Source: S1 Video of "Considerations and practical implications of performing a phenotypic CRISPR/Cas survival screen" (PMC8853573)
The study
The authors work with an adherent, diploid clone of the human leukaemic line KBM7. They built a derivative, the DIE line, in which doxycycline switches on a transgene for the transcription factor DUX4, whose misexpression underlies the muscle disease FSHD. They use the DIE line for a genome-wide CRISPR/Cas9 knockout screen with cell survival as the readout.

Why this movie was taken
It is part of the description of the cell system. It shows KBM7 cells, the parental line without the DUX4 transgene, given doxycycline (100 ng/ml according to the caption); companion movies show DIE cells without and with doxycycline. Green is AnnexinV-Alexa Fluor 488, added to the medium, a marker of apoptosis; grey is transmitted light. The methods also mention propidium iodide, but the caption names only AnnexinV. Single panel, live imaging on a confocal microscope (Zeiss LSM 700), 70 frames over 12 h; frame interval not stated, no printed clock or scale bar.

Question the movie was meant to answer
Does doxycycline treatment change AnnexinV staining or cell appearance in KBM7 cells without the DUX4 transgene over 12 hours, and if so, when and in which cells?

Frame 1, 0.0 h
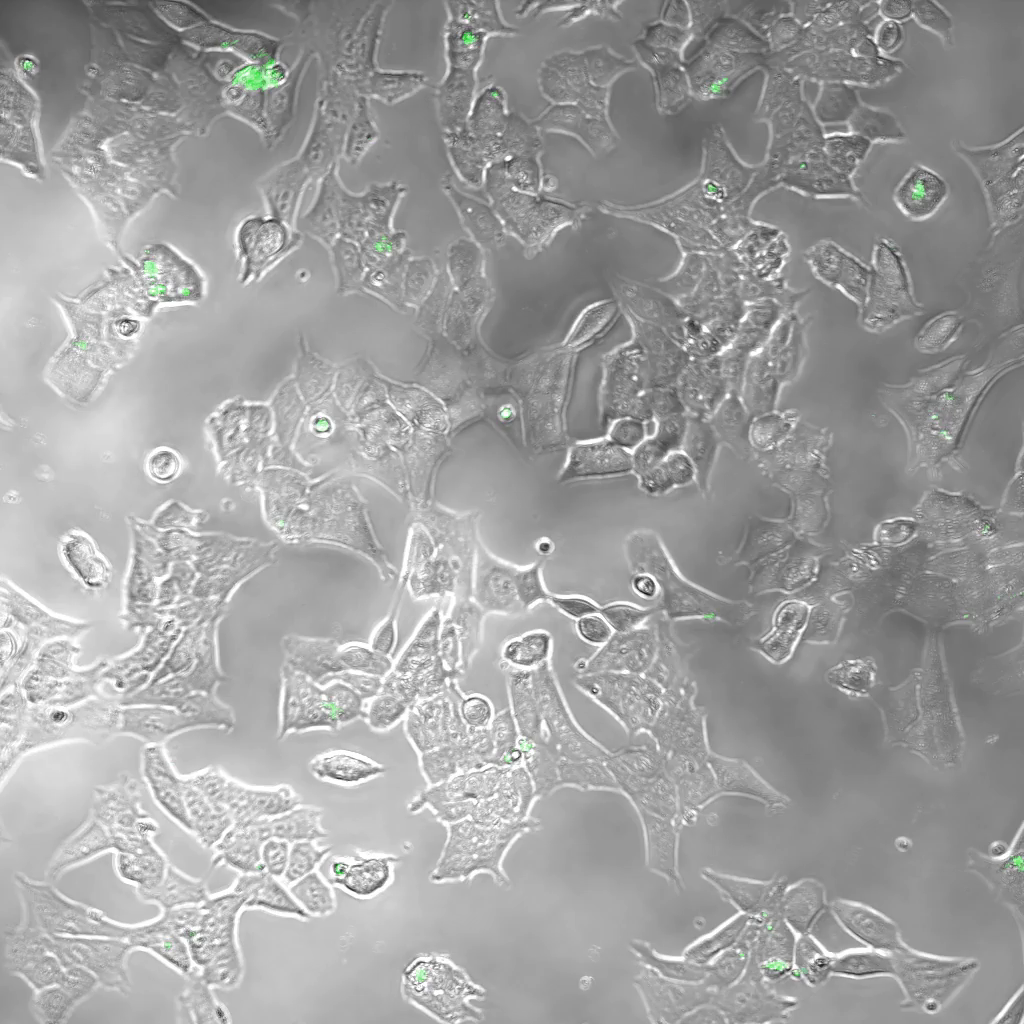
These are KBM7 cells, a leukaemic line represented here by an adherent clone, growing as spread islands joined by cell-cell contacts, with thin protrusions reaching into open substrate. A healthy cell keeps phosphatidylserine on the inner face of its plasma membrane using ATP-driven flippases. In apoptosis, caspases inactivate flippases and activate a scramblase, so the lipid reaches the surface and AnnexinV in the medium can bind it. AnnexinV can also enter through a ruptured membrane, so signal alone does not prove apoptosis.

Doxycycline has no DUX4 transgene to switch on here, so the movie tests whether the drug itself, the labelling or the imaging harms cells. Doxycycline can inhibit mitochondrial translation. In other human lines, four days at 100 ng/ml lowered oxygen consumption in three lines but slowed growth in only one of nine (PMC3669316), so a strong effect within 12 h would be unexpected.

At the start the population looks mostly viable: the great majority of cells are flat, attached and AnnexinV-negative. A few are rounded or pinched into two lobes, possibly dividing or loosely attached. AnnexinV already marks small round bodies, probably apoptotic remnants, and granular patches on some cells that remain well spread. Those patches may be adhering or engulfed debris, or internalised probe, rather than death of the host cell. This is the background death against which any increase must be judged.

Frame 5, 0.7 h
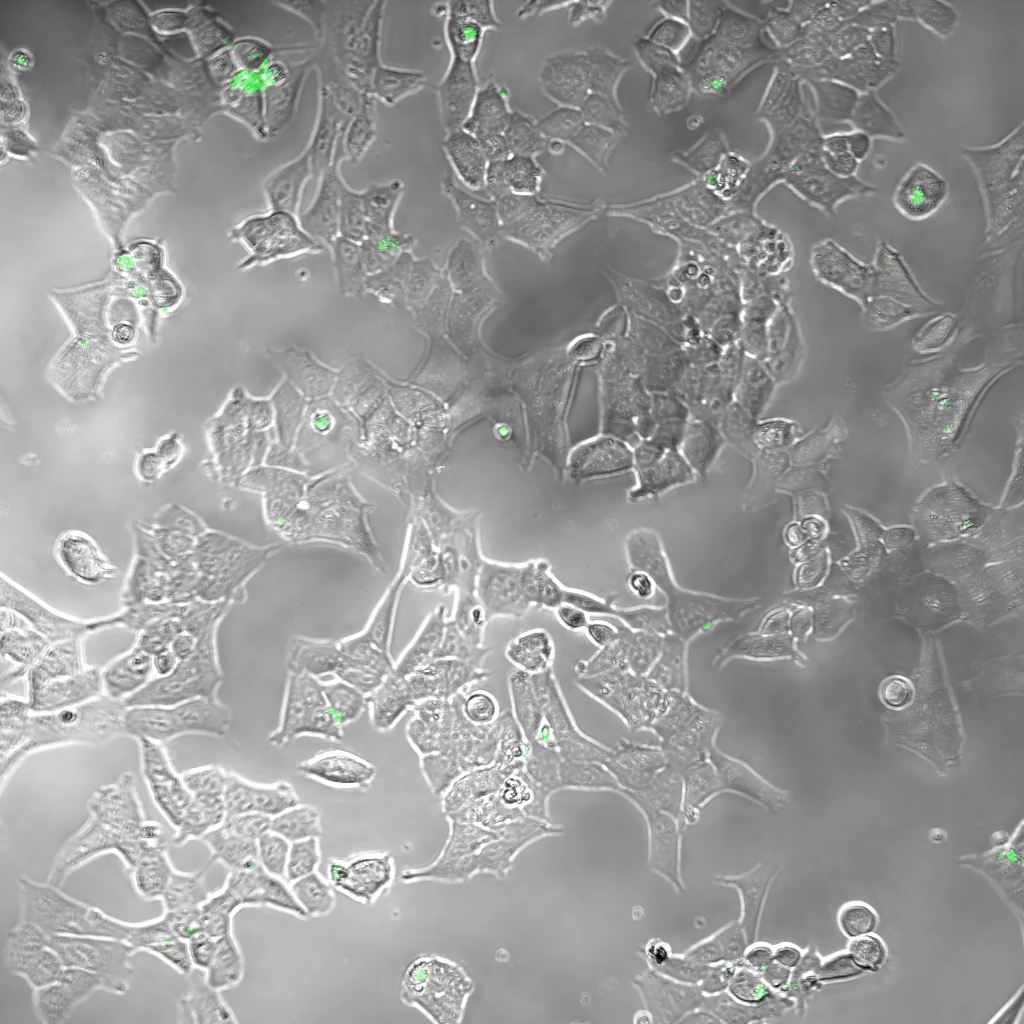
The population is dividing, which makes acute drug or light toxicity unlikely so far. In mitosis, a cell withdraws its adhesions and rounds up under a stiff actomyosin cortex; after the chromosomes separate, a RhoA-driven contractile ring pinches it in two. A free round cell becomes a two-lobed pair by 0.2 h. Within the central island, another rounded cell is paired by 0.3 h and its daughters flatten back among their neighbours by 0.7 h. A spindle-shaped cell at the island's edge also yields two joined bodies by 0.5 h. This supports division as the explanation for some of the rounded and pinched cells seen at the start.

An isolated cell that first spread is round by 0.7 h, perhaps entering mitosis, but rounding alone could also be detachment.

AnnexinV stays mostly on the same patches and small bodies, with no population-wide gain. A few lumpy, bubbly cells now appear in the upper right and lower central islands, probably sporadic death, but they have little or no AnnexinV, so apoptosis is unproven. A dark, unlabelled clump on the lower right island arrives from the medium at about 0.3 h, so it is settled debris or an old corpse, not a cell dying here.

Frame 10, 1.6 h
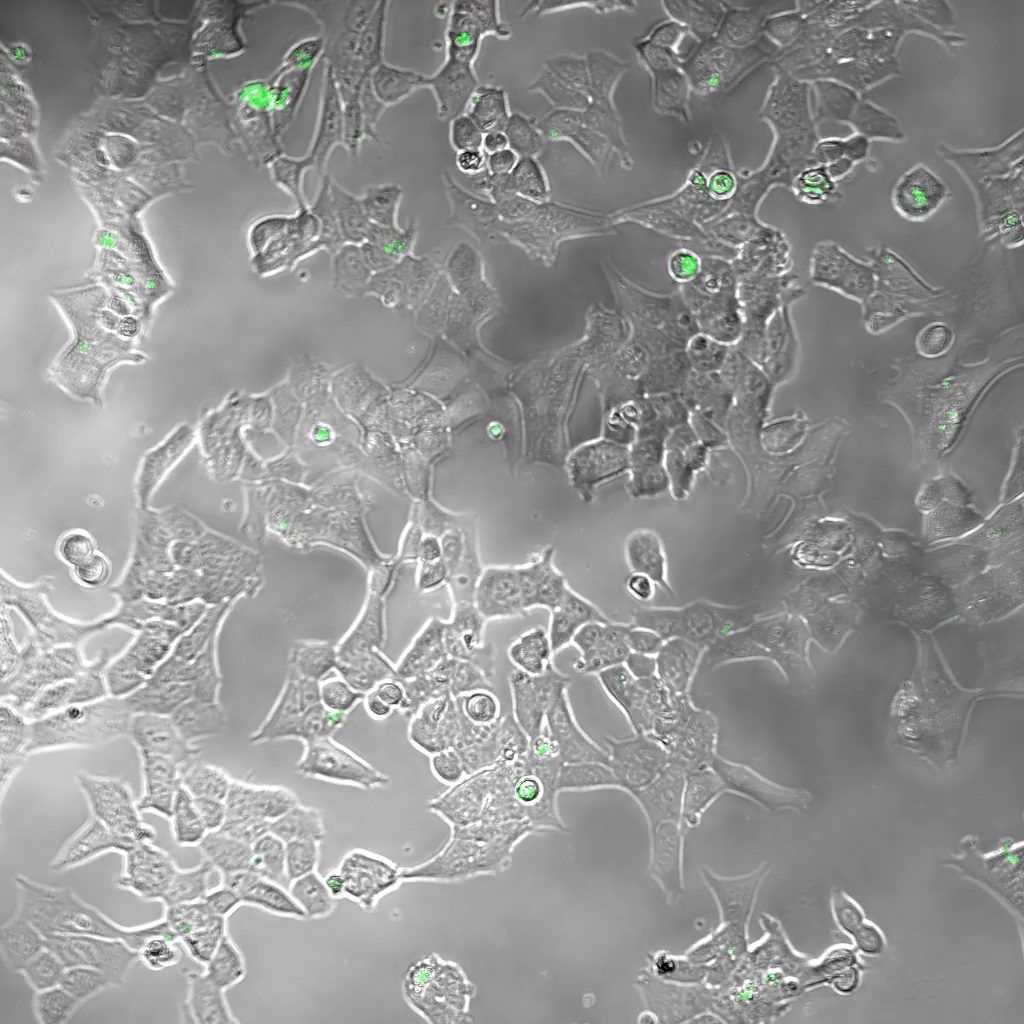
A few KBM7 cells are now dying by what looks like apoptosis, which strengthens my earlier "unproven" reading. Three of the bubbly cells or clusters seen at 0.7 h, two in the upper right islands and one in the lower central island, compact and gain AnnexinV between 1.0 and 1.2 h. Another upper right cell blebs by 1.2–1.4 h and labels by 1.6 h. Blebbing therefore precedes detectable AnnexinV binding by minutes to tens of minutes. Caspase-cleaved ROCK1, which drives apoptotic blebbing elsewhere (PMC11139034), probably drives it here, with scrambling or later leakage supplying the signal. Some end as smooth spheres, perhaps swollen by secondary membrane failure. Other lumpy cells remain unlabelled.

Division continues: the isolated cell that had rounded by 0.7 h splits by 1.2 h and its daughters flatten beside a spread neighbour by 1.6 h, so that rounding was mitosis. The free oval cell at the left becomes two-lobed by 1.4 h, which may be division but is not yet proof of it. Rounded cells carrying AnnexinV patches also respread, favouring adherent debris over host death. These deaths are scattered; whether doxycycline contributes cannot be judged without untreated KBM7 cells.

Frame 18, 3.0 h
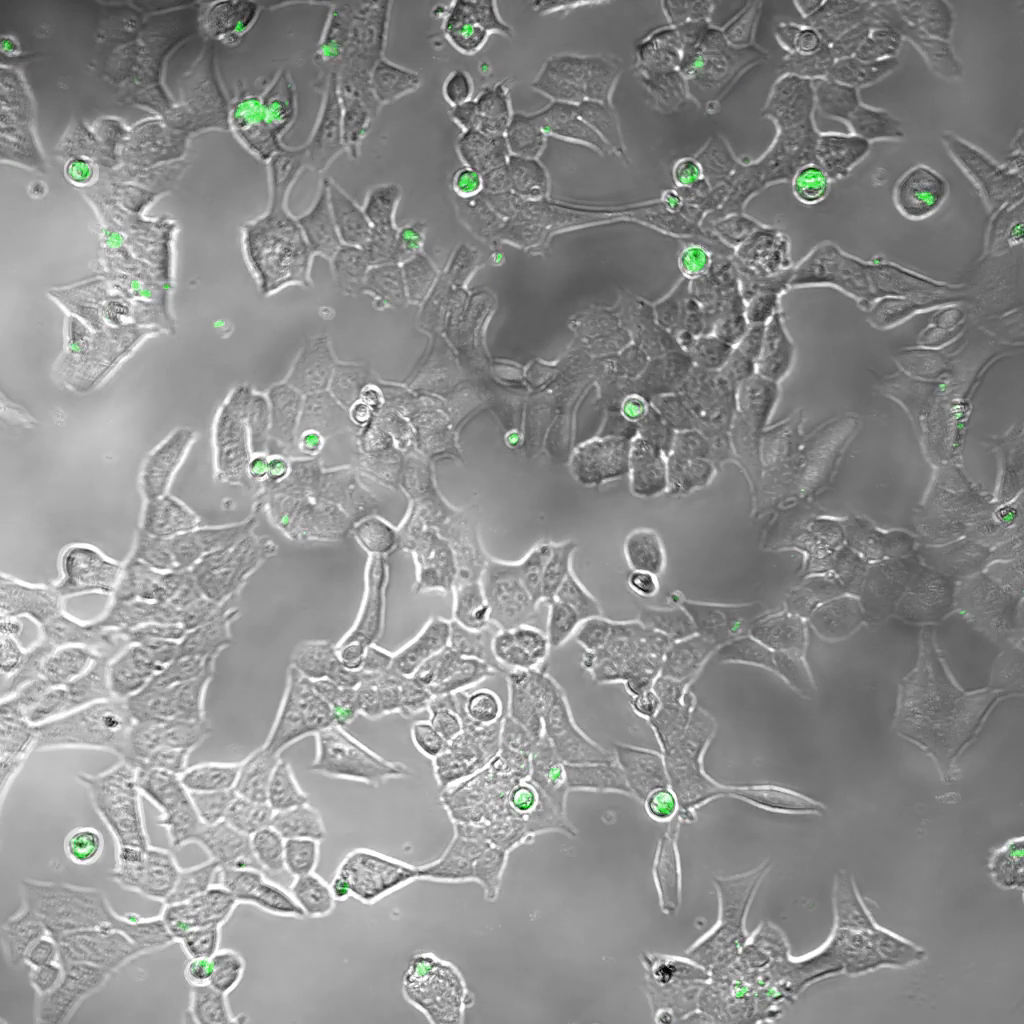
Scattered apoptosis continues, and labelled dead cells are accumulating because the corpses persist: substantial AnnexinV-positive bodies rise from about four at 1.6 h to about thirteen. About seven more cells or clusters become AnnexinV-positive, spread across separate islands rather than in one patch. Two that were bubbly at 1.6 h, in the upper central cluster and the central island, compact into labelled spheres by 2.1 h. A lower right cell is blebbing at 2.3 h, labels by 2.4 h and is a smooth sphere by 2.6 h. This repeats the earlier order: blebbing, AnnexinV binding, then a sphere. Signal across the sphere's interior suggests, without proving, secondary membrane failure.

Lumpiness alone does not predict death: one lumpy cell at the right flattens unlabelled, and another stays lumpy and unlabelled. In neuronal lines, blebbing cells can also recover (PMC10329692).

Most cells remain spread and AnnexinV-negative. Above the central island, a cell rounds up by 2.3 h, becomes two-lobed at 2.4 h and flattens by 2.8 h, so division continues. The free oval cell at the left is less orderly: it has three lobes at 1.9–2.1 h, then respreads as one joined body by 3.0 h, so its lobing may be unequal or failed division. With deaths roughly as frequent as after 1.0 h, sporadic turnover is likely, though a mild effect of drug or light remains possible.

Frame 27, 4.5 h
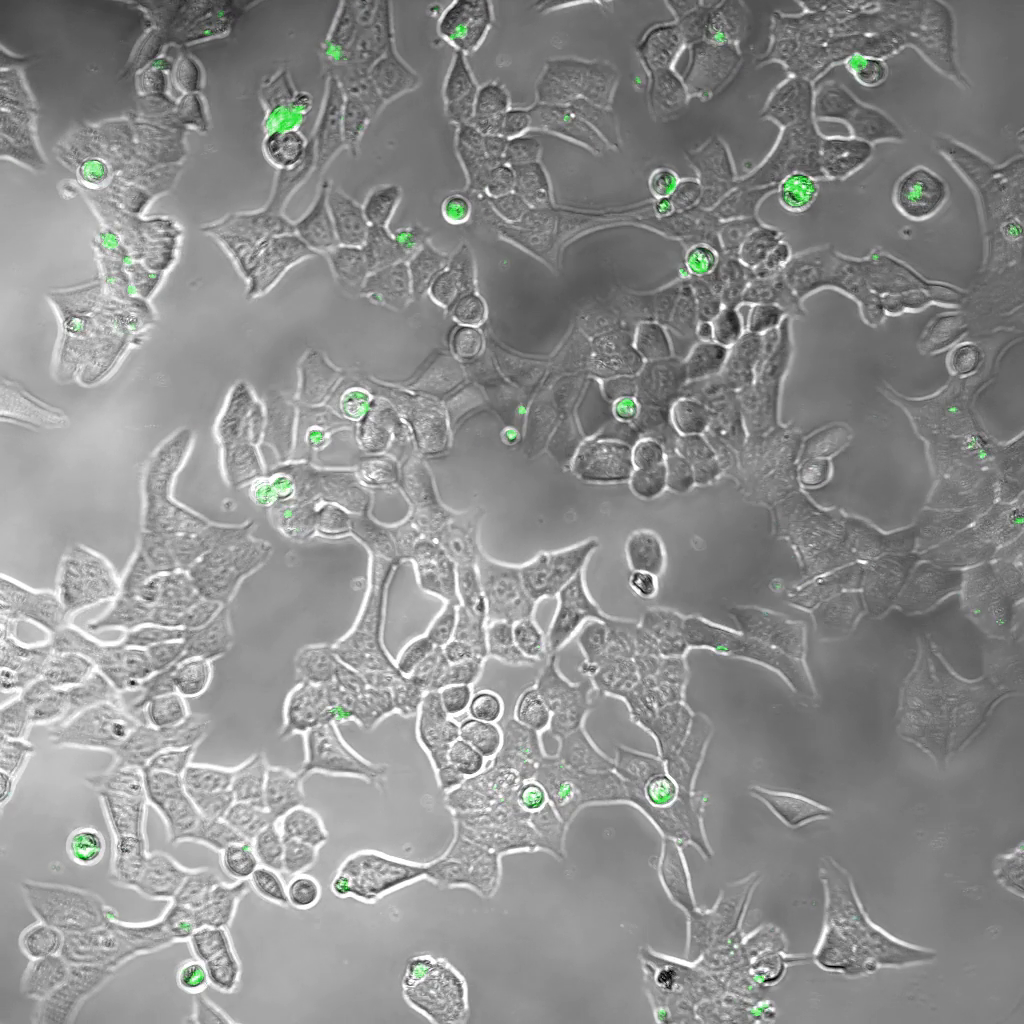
Division and migration now outpace new death in these KBM7 cells, so there is no sign of a growing toxic response to doxycycline. Two new deaths are clear. An unlabelled, two-lobed bubbly body in the left central island becomes a single sphere with faint AnnexinV by 3.1 h and is plainly labelled by 3.5 h. In the upper right island, a cell blebs unlabelled from 3.3 h and first binds AnnexinV at 4.0 h, mostly on one side, repeating the earlier order. Most other bright spheres are corpses from before, and total AnnexinV signal barely rises.

At least four cells complete division. In the upper central cluster, one is round at 3.8 h and paired at 4.0 h; another, near the lower central island, is paired by 4.2 h and its daughters spread by 4.5 h; a third, at the lower edge of the central island, is paired by 4.5 h. In the upper left, a spindle-shaped cell rounds, pairs at 4.3 h and is flattening by 4.5 h.

The cell bearing the large AnnexinV patch rounds by 3.5 h and stays round. Its body remains largely unlabelled, so delayed mitosis, detachment and early death all remain possible.

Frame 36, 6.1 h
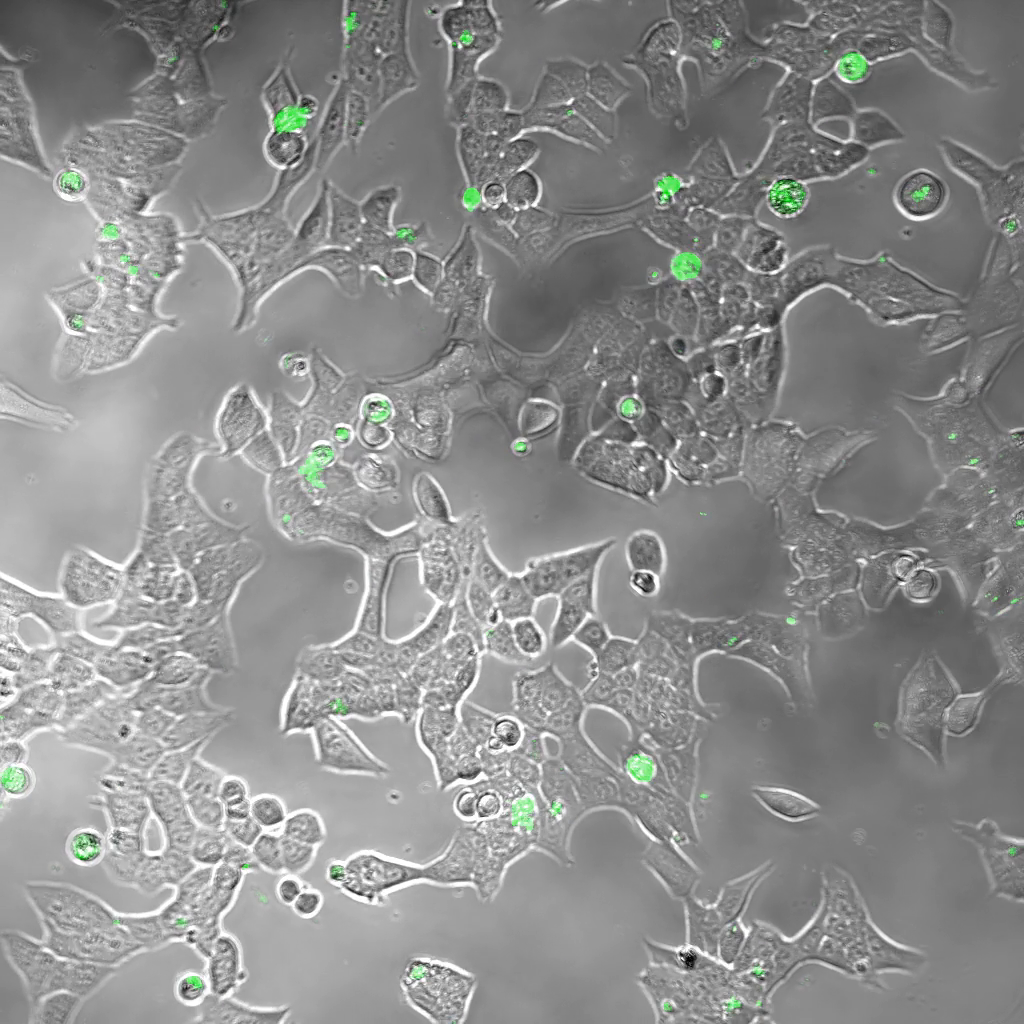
The main change is in cells already dying: several corpses progress to late membrane failure while the living KBM7 population keeps dividing. AnnexinV signal spreads over about a third more area while the number of substantial labelled bodies stays near sixteen to eighteen. Labelled spheres in the upper right and lower central islands lose their refractile rims and fill with AnnexinV, most clearly between 5.2 and 5.9 h, and one upper right corpse widens by about 15%. One of a touching pair at the left central island collapses into a granular patch by 5.9 h. Without ATP to power ion pumps, corpses probably swell and rupture, letting AnnexinV reach inner membranes. Brighter signal here therefore means older corpses as much as new death.

The upper right cell that blebbed and labelled on one side now labels throughout, completing the same sequence. A labelled sphere at the left edge first appears at 5.7 h as a sliver already carrying AnnexinV, so it probably moved into view.

Division is widespread: one of the rounded cells stacked between the central islands pairs at 5.4 h and its daughters flatten unlabelled by 5.7 h, a cell at the right edge pairs at 5.2 h, and a free round cell at lower left, round since about 4.2 h, is two-lobed from 5.7 h. The rounded cell beside the large AnnexinV patch remains unlabelled and undivided after 2.5 h, making normal mitosis less likely. Still, doxycycline shows no population-wide toxicity.

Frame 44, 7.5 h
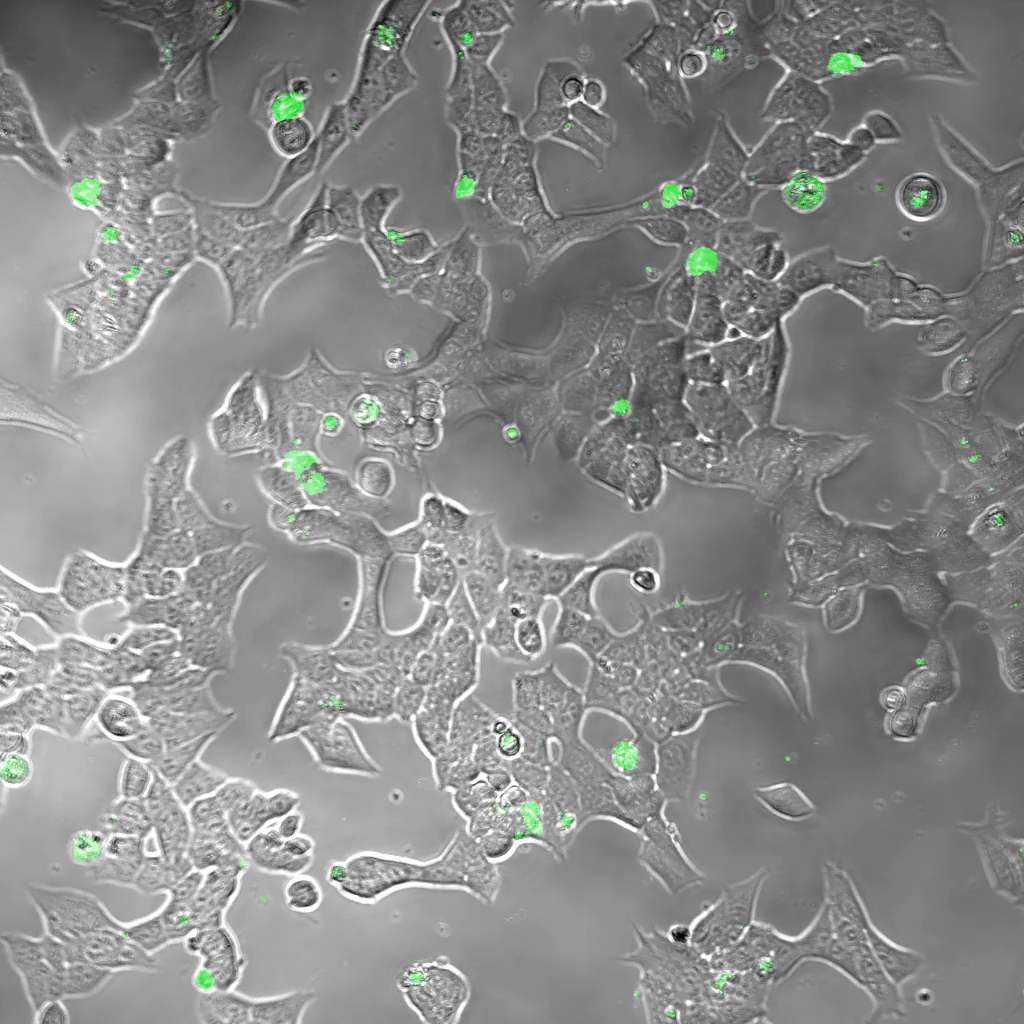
The KBM7 population is still completing mitosis normally, which is hard to reconcile with strong toxicity from doxycycline or light. An oval cell above the lower central island rounds by 6.3 h, pairs by 6.8 h and begins flattening by 7.3 h. An upper central cell pairs at 6.8 h and its daughters spread by 7.3 h. The bright-edged cell between the islands is two-lobed at 6.8 h and then flattens, and two neighbours in the upper right island divide between 7.0 and 7.5 h.

Most new AnnexinV comes from old corpses, since the number of substantial labelled bodies hardly changes. Labelled spheres at the left islands, upper right and lower left fill with signal or collapse into granular patches, consistent with late membrane rupture. One new death has a different history: a cell in the lower central island that had stayed round and unlabelled since 0.0 h sheds blebs by 6.3 h and gains faint AnnexinV from about 7.0 h. Its long rounding fits mitotic arrest followed by apoptosis, or loss of adhesion; neither is reported here.

The free two-lobed cell at lower left draws together into one rounded body by about 7.0 h, with a faint line still across it, so cytokinesis may have failed or its daughters may be pressed together. The rounded cell beside the large patch remains unlabelled and undivided.

